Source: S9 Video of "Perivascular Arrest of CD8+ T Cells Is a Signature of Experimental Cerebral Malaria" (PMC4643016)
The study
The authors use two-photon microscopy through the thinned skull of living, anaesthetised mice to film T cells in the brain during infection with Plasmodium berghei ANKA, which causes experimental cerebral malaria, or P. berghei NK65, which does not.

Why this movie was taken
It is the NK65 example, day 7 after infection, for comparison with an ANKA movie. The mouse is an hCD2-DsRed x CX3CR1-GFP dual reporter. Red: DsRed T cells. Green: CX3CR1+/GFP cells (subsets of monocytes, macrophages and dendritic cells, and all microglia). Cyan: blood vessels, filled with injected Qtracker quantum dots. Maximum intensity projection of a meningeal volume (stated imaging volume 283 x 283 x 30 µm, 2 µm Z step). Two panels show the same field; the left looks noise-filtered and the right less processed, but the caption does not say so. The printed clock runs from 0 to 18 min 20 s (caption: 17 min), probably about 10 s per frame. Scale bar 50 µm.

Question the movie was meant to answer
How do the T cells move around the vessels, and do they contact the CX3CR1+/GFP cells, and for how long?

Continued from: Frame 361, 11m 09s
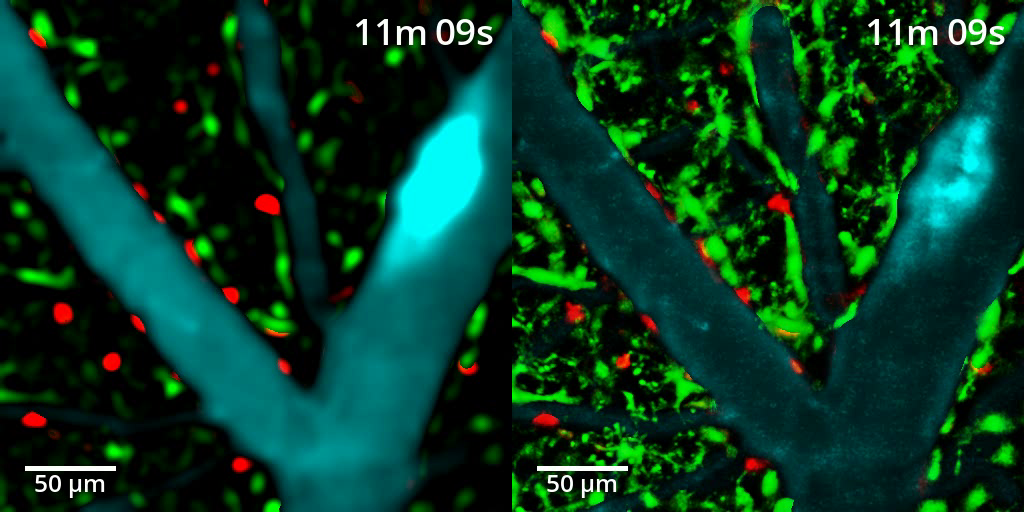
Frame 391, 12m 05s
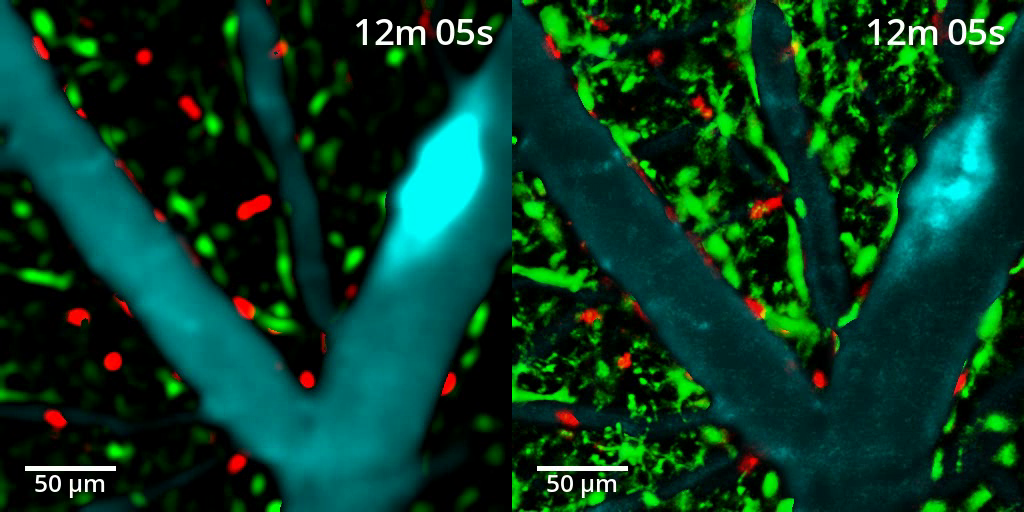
The T cells sweep onward past CX3CR1-GFP cells, and the quickest appears to run along a capillary. Between the branches, one travels about 35 µm away from the fork in 42 s if it is a single cell. It traces a faint Qtracker-filled capillary visible in the less processed panel, stretching along it at 11m 37s and stopping as a round body on it by 11m 51s. At about 50 µm per min this is unusually fast for crawling, so it may have moved inside the lumen, although the outer wall is possible. A second, stretched T cell appears near its starting point beside a branched GFP cell at 12m 05s, probably from another depth.

Across the large right branch, the T cell's curved contact lasts about 40 s in all before it moves about 13 µm to the vessel border. High on the large left branch, the crescent slides off its GFP cell and dims to a streak, perhaps flattening or leaving the imaged depth. Lower down, a T cell advances about 10 µm and overlaps the near end of the fork's GFP cluster, while the earlier one still lies underneath.

Beside the narrow vessel, the long-associated T cell stretches into two lobes, sending its front away from the vessel while its rear stays near GFP signal, as a crawling cell would before detaching. The slow T cell left of the large branch still stays put.

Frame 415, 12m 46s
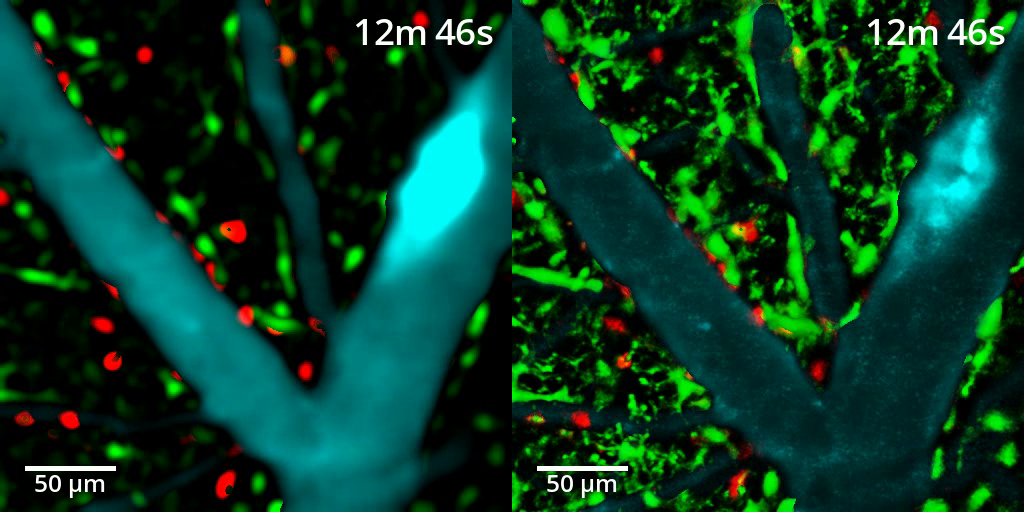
The T cells keep releasing CX3CR1-GFP cells, and the association beside the narrow vessel now ends. The two-lobed T cell there draws in its rear, a short tail at 12m 19s and gone by 12m 32s, and travels about 17 µm toward the large left branch. The association lasted about 7 min with interruptions, so it was prolonged but not a stable arrest. The cell now overlaps other GFP signal. The T cell under the fork's GFP cluster has also stayed about 7 min, dimming to a sliver around 12m 19s and then brightening, and a second overlaps the cluster's near end after 41 s.

Left of the large branch, a T cell crosses a faint GFP body: its notch stays fixed in the tissue while the cell slides past, ending about 14 µm along with an intact outline. This favours masking over true wrapping. Two others move along a small side vessel toward the large branch.

In the crook of the fork, a body carrying both DsRed and GFP crawls about 13 µm from the right branch's border toward the narrow vessel. Its two signals move together, so it is probably one cell with both markers. The T cell on the capillary between the branches has not moved since 11m 51s, and the slow one left of the large branch stays put.

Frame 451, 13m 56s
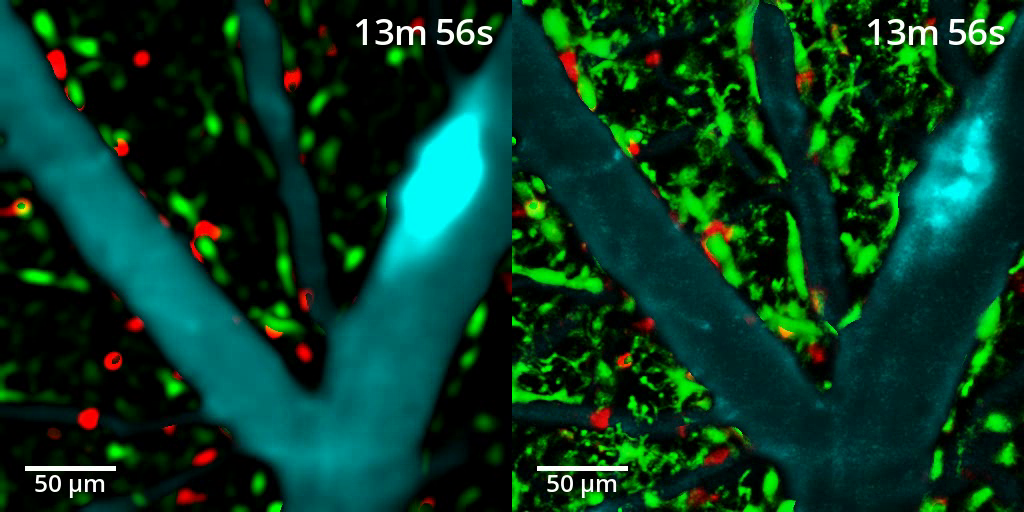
The T cells converge on shared routes as they search, and the former long-associated T cell now reaches the large left branch. It overlaps its second CX3CR1-GFP partner until about 13m 28s, then sends a blunt lobe toward the vessel and flows after it. Meanwhile a T cell on the border stretches along another GFP cell, moving away from the fork, until by 13m 56s the two outlines merge around that cell's end. Two T cells probing one GFP cell would fit, but so would crowding in a narrow passage.

At the fork, the T cell under the GFP cluster stays, over 8 min after it appeared, while the T cell at the cluster's near end fades against the vessel edge, probably moving above, below or out of the imaged depth. The body carrying both markers crawls on along the narrow vessel's border, its DsRed and GFP still together.

Left of the branch, one T cell crawls about 19 µm to the vessel. On the small side vessel, the trailing T cell catches the leader by 13m 28s, and only one outline remains. The slow T cell still stays put, and so does the T cell on the capillary, now for about 2 min: two motionless cells amid this motility.

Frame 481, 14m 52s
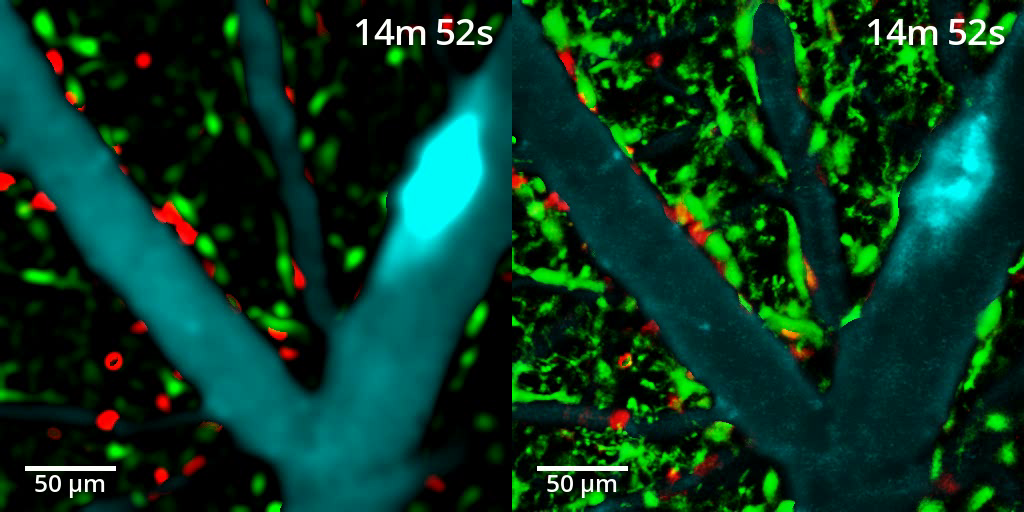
The T cells hold together or stay beside CX3CR1-GFP cells while still creeping forward. High on the large left branch, the merged DsRed signal gathers from around the GFP cell's end, then extends away from the fork and by 14m 52s spans two GFP cells, about 17 µm along. Its waisted, two-lobed shape supports two T cells in tandem, though one stretched crawler could look similar.

Beside the narrow vessel, the body carrying both markers lengthens by 14m 10s and advances about 13 µm away from the fork to lie against an elongated GFP cell. Its own GFP means that such an overlap need not report a partner. At the fork, the T cell under the GFP cluster has now kept its place for just over 9 min, followed frame by frame, the longest contact so far; another T cell flattens and closes in.

Left of the large branch, a sliver at the small side vessel's edge lengthens across it by 14m 24s, then rounds up beside a GFP cell, as if a T cell squeezed over or under the vessel. Farther up, one T cell slides off its GFP overlap toward the branch. The slow T cell and the one on the capillary stay put.

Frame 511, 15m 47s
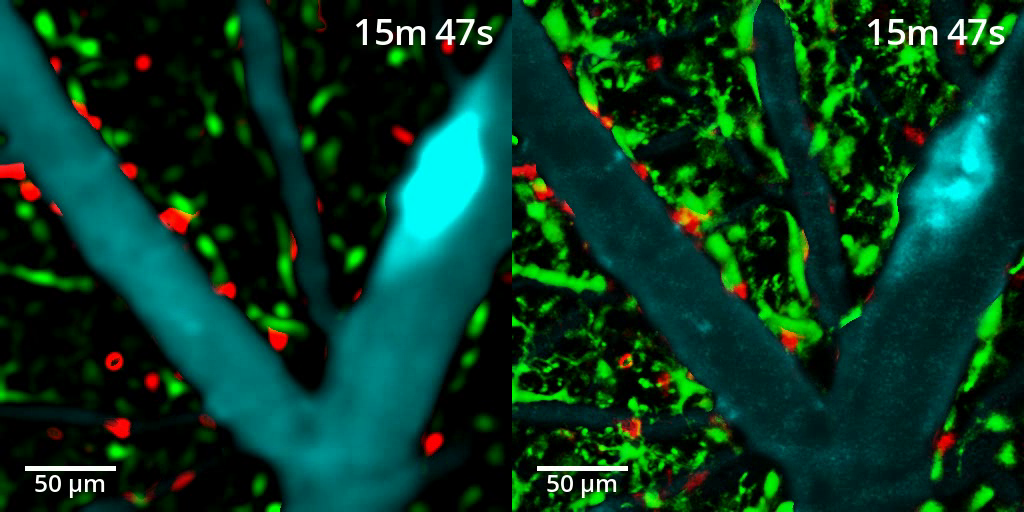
The T cells pass one another and squeeze along shared borders. High on the large left branch, the waisted DsRed body opens into two T cells by 15m 19s, supporting the tandem pair in my last note. By 15m 47s one compact outline overlaps the CX3CR1-GFP cell, so the partner is probably hidden or out of the imaged depth. Nearer the fork, a sliver-thin T cell slips past a GFP body, rounding up about 15 µm along, and passes a slim body with both markers creeping the other way.

Beside the narrow vessel, the dual-marked body thins between a GFP cell and the vessel, advancing about 16 µm away from the fork. At the fork, the incoming T cell joins the one under the GFP cluster at 15m 06s and they become one wedge, so contact continues but the long dweller can no longer be told apart.

On the large right branch's inner edge, a T cell emerges after 15m 06s and moves outward. It could be leaving the vessel, but emerging from above or below is as likely. On the opposite border, another narrows as it passes a GFP cell, then regains its bulk about 22 µm along. On the small side vessel, a T cell comes to overlap a GFP process. The slow T cell stays put, as does the one on the capillary.

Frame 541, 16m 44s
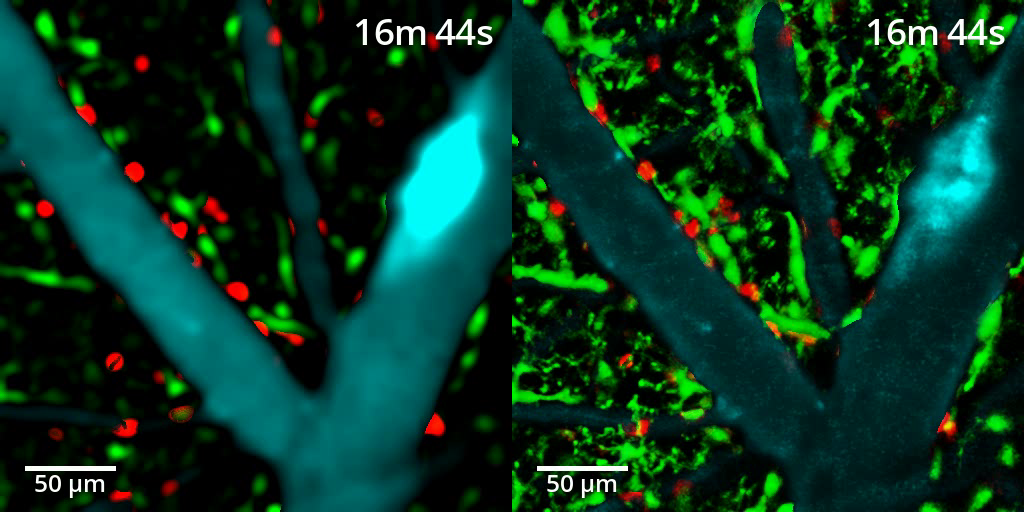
The T cells leave the large left branch as well as follow it. The hidden partner noted at 15m 47s reappears: a lobe emerges beyond the CX3CR1-GFP cell at 16m 01s, separates by 16m 15s and moves about 10 µm farther from the vessel, while a waisted DsRed body stays on the border. The two probably squeezed past the same GFP cell, one on each side.

At the fork, the wedge flattens under the GFP cluster, then shows at two places about 19 µm apart, most simply the two T cells that joined there parting again, though one stretched beneath the cluster could look similar.

The T cell that emerged beside the large right branch crawls about 16 µm farther, fading as it goes, probably changing depth. On the opposite border, another gains about 11 µm and overlaps a GFP cell from about 16m 15s.

On the small side vessel, one T cell slows to a stop where it overlaps a GFP process, while a GFP body with a DsRed rim travels toward it about 8 µm from 16m 01s. Not every GFP cell is fixed, then. A T cell appears over the narrow vessel at 16m 29s, inside or above it. The slow T cell and the one on the capillary stay put.

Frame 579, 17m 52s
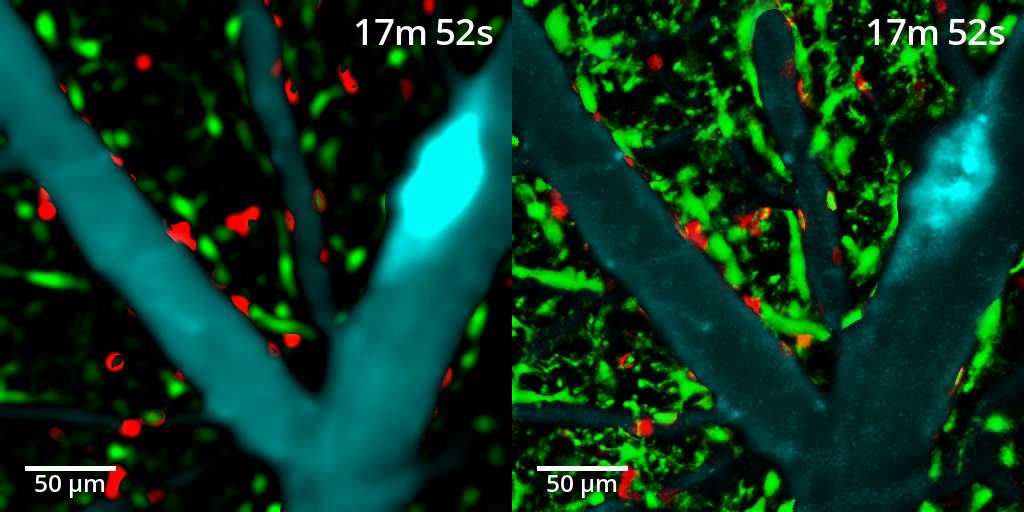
The T cells end this interval still travelling and exchanging positions among CX3CR1-GFP cells. Between the branches, the T cell that split from its partner at 16m 15s bends, then crosses about 16 µm from the large left branch toward the narrow vessel and newly overlaps GFP signal. Another leaves a GFP cell and crawls about 19 µm to the narrow vessel's border. The T cell that faded beside the large right branch probably brightens again, advancing about 26 µm, which supports a depth change.

Over the narrow vessel, a T cell glides steadily about 16 µm toward the fork, far slower than flow would carry it, so it is crawling inside or outside the wall. Nearer the fork, a body with both DsRed and GFP appears on this vessel's border from 17m 25s. On the small side vessel, the GFP body with a DsRed rim travels about 15 µm with its two signals together and reaches the T cell that has stopped there. Stacked cells would hardly keep in step so far, so a CX3CR1-expressing T cell is the simpler reading.

High on the large left branch, two T cells thin to slivers, flattening or slipping over or under the vessel. At the fork, one DsRed part gathers into a round body while the other dims, favouring two cells. The slow T cell and the one on the capillary stay put.

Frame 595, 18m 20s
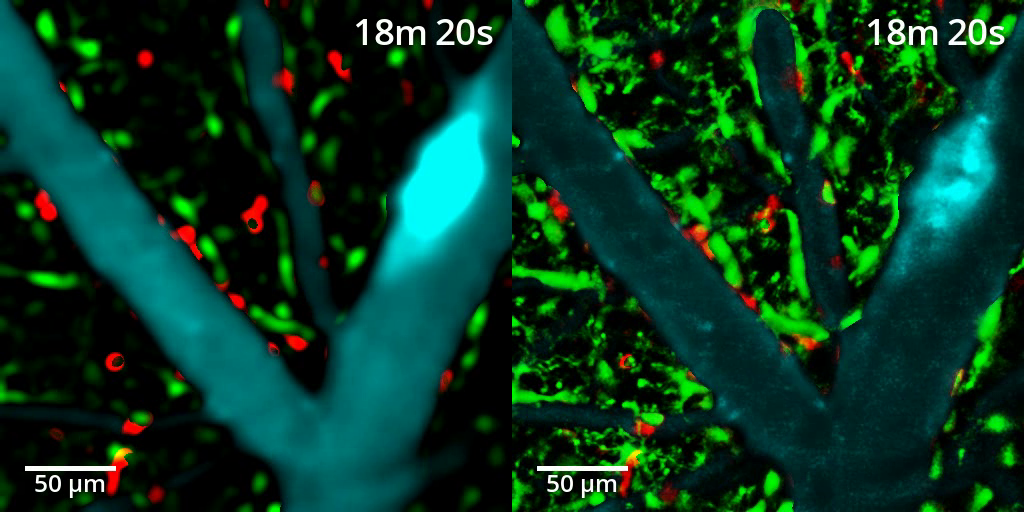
The T cells end the recording still crawling, and another apparent enclosure looks like passage over a fixed CX3CR1-GFP cell. Between the branches, a T cell pivots within 14 s, but the gap in its DsRed signal stays put in the tissue, as masking by the GFP body would produce.

Near the upper narrow vessel, one T cell advances about 10 µm. The cell gliding over that vessel dims as it moves about 5 µm more and meets the outline of a T cell at the border, while another at the border lower down vanishes, probably changing depth. The DsRed and GFP signals of the mixed body there drift together, again favouring one cell carrying both.

Near the small side vessel, a stretched T cell reaches a GFP cell by 18m 06s and bends round its edge by 18m 20s, and the stopped T cell is now pressed by the dual-marked body. At the fork, DsRed has bordered the underside of the GFP cluster in every frame since 05m 35s, for over 9 min apparently as one T cell and later as at least two.

Overall, roaming with mostly brief or sliding contacts predominates here, with a few long dwellers. The slow T cell and the one stopped on the capillary since 11m 51s remain the immobile exceptions.

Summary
At this brain surface, T cells outside or against the vessel wall patrol among mostly fixed CX3CR1-GFP cells that could present antigen. At 00m 00s, DsRed T cells already line the large left branch. Until 18m 20s most crawl amoeboid-fashion, stretching, squeezing and rounding up, often covering 10–20 µm per minute. They travel both ways along the same vessel border (00m 55s), revisit positions (02m 04s), and also cross tissue between vessels (17m 52s). The occupants therefore turn over while the gathering persists.

Contacts with GFP cells mostly break or slide. There are exceptions. A T cell under the fork's GFP cluster can be followed from about 05m 35s to 14m 52s, sliding along it without leaving. Another, beside the narrow vessel, kept an interrupted association from about 05m 35s to 12m 32s. Two T cells did not move: one left of the large branch throughout, and one on a capillary from 11m 51s. Qtracker showed no obvious leak and its signal outside vessels stayed flat, though subtle leakage could be missed. The movie cannot show whether antigen was recognised.

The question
The movie answers partly. Movement is clear: T cells crawl along vessel borders and between vessels, in both directions (02m 04s, 06m 30s, 17m 52s). They repeatedly meet GFP cells. Most followed overlaps last from seconds to about two minutes (04m 25s, 05m 35s), but one interrupted association lasts about 7 min, and the one at the fork over 9 min if a single cell is involved.

The same paper's other movies support the contrast. Of the area occupied by DsRed, 32% is still occupied about 1 min later here and 35% in another NK65 movie (S6), against 73% and 69% in two ANKA movies (S8, S4). These are single example movies.

True contact is uncertain because the projection collapses depth, some apparent wrapping was masking (12m 46s, 18m 20s), and some moving bodies carry both markers. Durations are cut short by cells changing depth.

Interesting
1. Two T cells stay put while neighbours roam. One left of the large branch holds for 18 min; a GFP process lies across it early, recedes around 11–12 min and returns, so that process alone does not explain the arrest. The other rounds up on a capillary after a fast run along it (11m 09s–11m 51s) and stays over 6 min without an obvious GFP partner. Each may be arrested on a partner, resident, lodged or unhealthy. Z-stacks, a viability dye and MHC blockade would help.

2. T cells over the narrow vessel creep toward the fork (09m 18s–10m 00s, and about 16 µm by 17m 52s). They may be crawling inside the lumen. In ANKA infection, parasite-specific CD8 T cells arrest on or crawl slowly along both luminal and extravascular surfaces, and adhesion blockade displaces only the luminal ones (PMC5131904). The side of the wall is not clear here. Orthogonal views, an injected anti-CD45 antibody and the same blockade could place them.

3. Several moving bodies carry DsRed and GFP together: one crosses from the fork's crook along the narrow vessel (12m 05s–15m 47s), one travels about 20 µm along the small side vessel (16m 29s–18m 06s). CX3CR1-expressing T cells are the simplest reading; in reporter mice, GFP appears on antigen-specific CD8 T cells from day 5 of a viral infection (PMC4667439). GFP cells that took up DsRed, or paired cells, are alternatives. Confidence is moderate. Flow cytometry of brain T cells and single-plane imaging would distinguish them.

